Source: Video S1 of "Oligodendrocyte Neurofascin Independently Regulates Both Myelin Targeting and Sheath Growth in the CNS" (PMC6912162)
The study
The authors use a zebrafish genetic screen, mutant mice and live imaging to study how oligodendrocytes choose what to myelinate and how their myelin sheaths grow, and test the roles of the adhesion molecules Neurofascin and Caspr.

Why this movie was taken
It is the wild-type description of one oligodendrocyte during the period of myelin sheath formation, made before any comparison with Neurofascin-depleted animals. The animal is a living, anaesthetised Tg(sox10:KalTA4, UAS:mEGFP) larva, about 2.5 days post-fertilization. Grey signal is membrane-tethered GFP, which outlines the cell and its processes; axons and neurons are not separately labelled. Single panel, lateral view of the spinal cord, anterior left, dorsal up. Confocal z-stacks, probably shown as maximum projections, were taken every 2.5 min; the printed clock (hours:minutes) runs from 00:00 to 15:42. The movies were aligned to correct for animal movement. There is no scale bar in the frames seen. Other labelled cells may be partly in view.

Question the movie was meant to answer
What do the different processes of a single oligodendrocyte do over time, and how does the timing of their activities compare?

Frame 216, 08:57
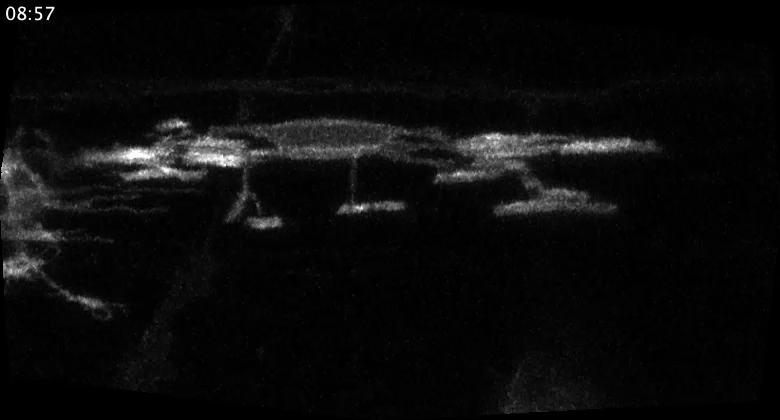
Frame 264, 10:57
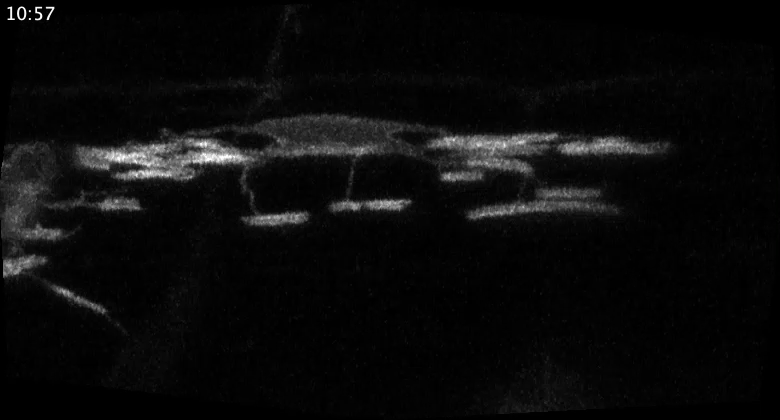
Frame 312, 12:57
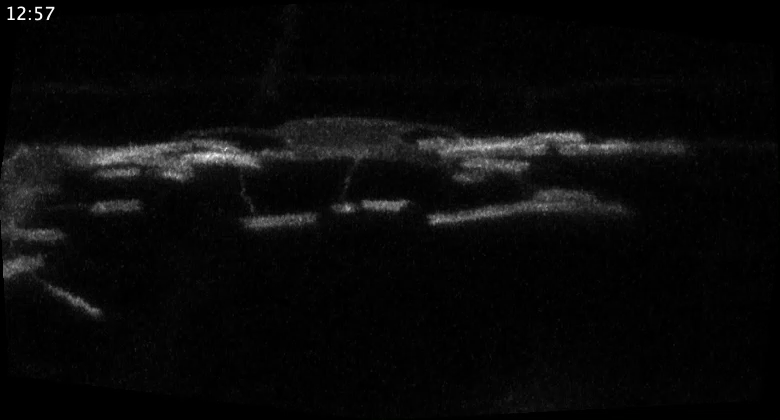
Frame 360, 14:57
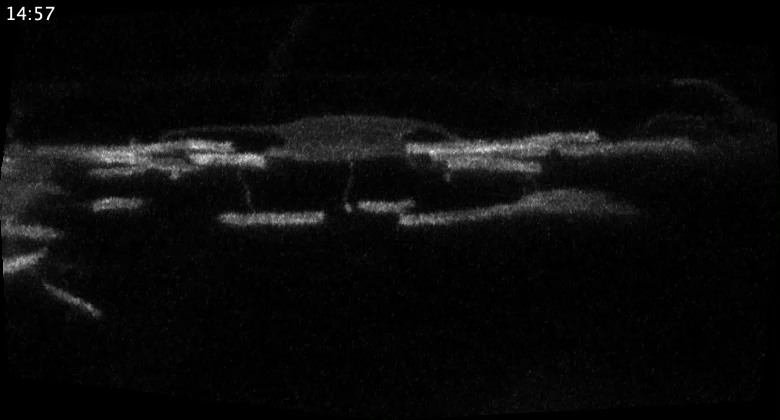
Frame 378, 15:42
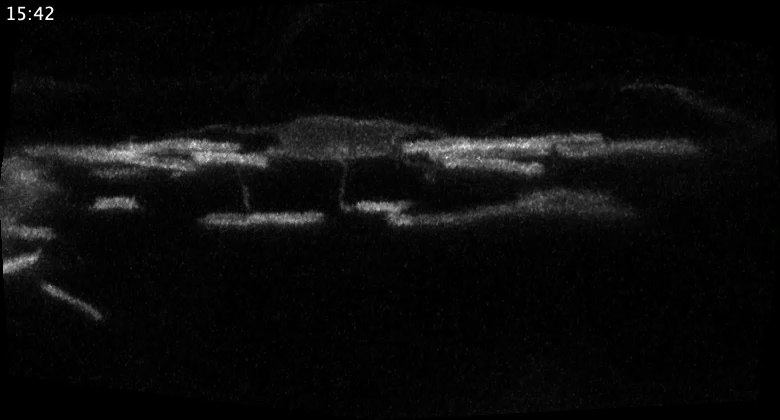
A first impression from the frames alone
Two segments of one cell may be closing on each other along one axon, leaving a possible future node gap. Seen: from 12:57 the soma-side end of the lowest posterior segment lies at the same dorsoventral level as the anteroventral segment, one level below the bar. By eye, the gap between them shrinks to roughly a third of its 08:57 width. Most of this comes from the posterior segment's advance, and closure looks slower at the end. The facing edge of the anteroventral segment has almost stopped by 12:57. The posterior segment passes beneath the bar piece without stopping, as expected if the bar is on another axon. Known: sheaths that meet on one axon can form a node. Inference: the shared level suggests one axon, but depth is lost in projection. If correct, one cell supplies both flanks of a gap, and the slowing could be an early sign of sheath-sheath sensing.

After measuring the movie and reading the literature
Two sheaths of one cell approach each other
In this single cell, two of its insulating sheaths grow toward each other until about a third of their original gap remains, but the movie cannot show whether they wrap the same nerve fibre, ends before they meet, and gives no good evidence that they sense each other.

An oligodendrocyte wraps several axon stretches at once, and nodes of Ranvier form where neighbouring sheaths meet. The first reader suggested that two sheaths of this cell close on each other along one axon and slow as they approach. Two needed tests cannot be run here: no z-stack or axon label shows whether they share an axon, and the movie stops before any meeting.

The approach itself is real, in one pair of one cell. The gap between the anteroventral and lowest posterior sheaths falls from 210 to 65.5 px between 08:57 and 15:42, leaving 31%; the posterior sheath supplies 73% of the change. Drift and threshold choice do not explain it. By the Fig. 5A scale bar this is roughly 23 to 7 um.

The slowing is not as described. The posterior edge moves at 10.6-17.8 px/h between 12:57 and 14:57 and at 19.9 px/h at the end. The anteroventral facing edge was still advancing at 12:57 and stalls only near 14:45, about 7-9 um short, while its other end had already begun to grow. Sensing is therefore poorly supported, and the cause of the stall is untested.

Evidence on a shared axon is mixed. For it, the posterior sheath later covers the place of a small sheath that the same cell had withdrawn by about 06:00, and an intermittent filament once lay near the same line, in 17 of 61 frames against 0 of 61 at 16-20 px away (11 of 61 at 8 px). Against it, no filament was found across the remaining gap, and the ends are 4 px out of level.

Other movies also caution against reading collinearity as one axon. Two of four opened contain a same-cell pair closing end to end. In control movie mmc3 the gap narrows from 88 to about 28 px and holds for 1.3 h, which would suit arrest at a gap. In Neurofascin-depleted mmc4 the ends appear to slide past each other.

The paper shows this cell in Fig. 5A and labels the two sheaths slow and rapid growth, without discussing convergence. Convergence into nodes is established (PMC5387178; PMC6805957), and two internodes of one oligodendrocyte on one axon have been reconstructed by electron microscopy (PMC13676743). What remains is one live approach, with a shared axon at about 35%. The original stacks and longer imaging would settle it.

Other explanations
(1) Different, parallel axons overlapping in projection: about 65%. For: no axon label, projection likely (a check states it for figures), level offset, negative gap track, mmc4 pair. Against: near-shared contour and the early transient sheath on the posterior line. Compatible with the best explanation.
(2) Sheath-sheath sensing slows closure: about 5%. For: anteroventral facing edge stalls from about 14:45 while its far end grows. Against: posterior edge does not slow; stall is 7-9 um away with no visible contact; far-end growth started earlier; closure varies as much at other times.
(3) Stall at a local axonal barrier or pre-set nodal site: about 20% as the reason for the stall. For: sheaths, filopodia and varicosities are scored as barriers in zebrafish (PMC7523326). Against: no marker here; the stall lasts about an hour and may be normal pausing.
(4) Drift, bleaching or threshold artefact: about 2%. Against: checks.

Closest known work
Nearest: PMC13676743 (opened): volume EM of rat cortex reconstructs two internodes of a single oligodendrocyte on one axon. Same configuration; static, cortical, and its node interfaces are between different cells. Left as new here: only a live time course of one approaching pair, with the shared axon unproven.
PMC5102443 (opened): none of 55 mouse optic nerve oligodendrocytes myelinated an axon twice; modelling finds insufficient evidence for active avoidance. 
PMC5387178 (opened): CNS nodes assemble as oligodendroglial processes converge, helped by axoglial adhesion; fixed mouse tissue.
PMC6805957 (opened): heminodes fuse when sheaths meet; sheaths must stop on contact, and overgrow without Caspr and MAG.
PMC7523326 (opened): zebrafish nascent sheath growth scored against barriers within 6.5 um; axon space not a major driver of subtype differences.
PMC6912162 (source, opened): same cell, growth only.

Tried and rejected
Vertical width as depth cue: no difference. Late membrane bridge: only smooth halo decreasing from the bar. Early filament across the gap: negative. Posterior-edge slowing: absent. Bar right edge: measurement jumped to 360-364 in several frames, unused. A check posterior edges at frame 264 and low-threshold comparisons there failed because the sheath lay outside the fixed band. In a check the filament in frames 58-66 lay up to 10 px above the later line at x 420 and about 5 px below it at x 510; at frames 100-112 contrast was near null for x 460 and beyond. mmc4 automatic edges are unreliable once the ends overlap; that ending is read from the images.

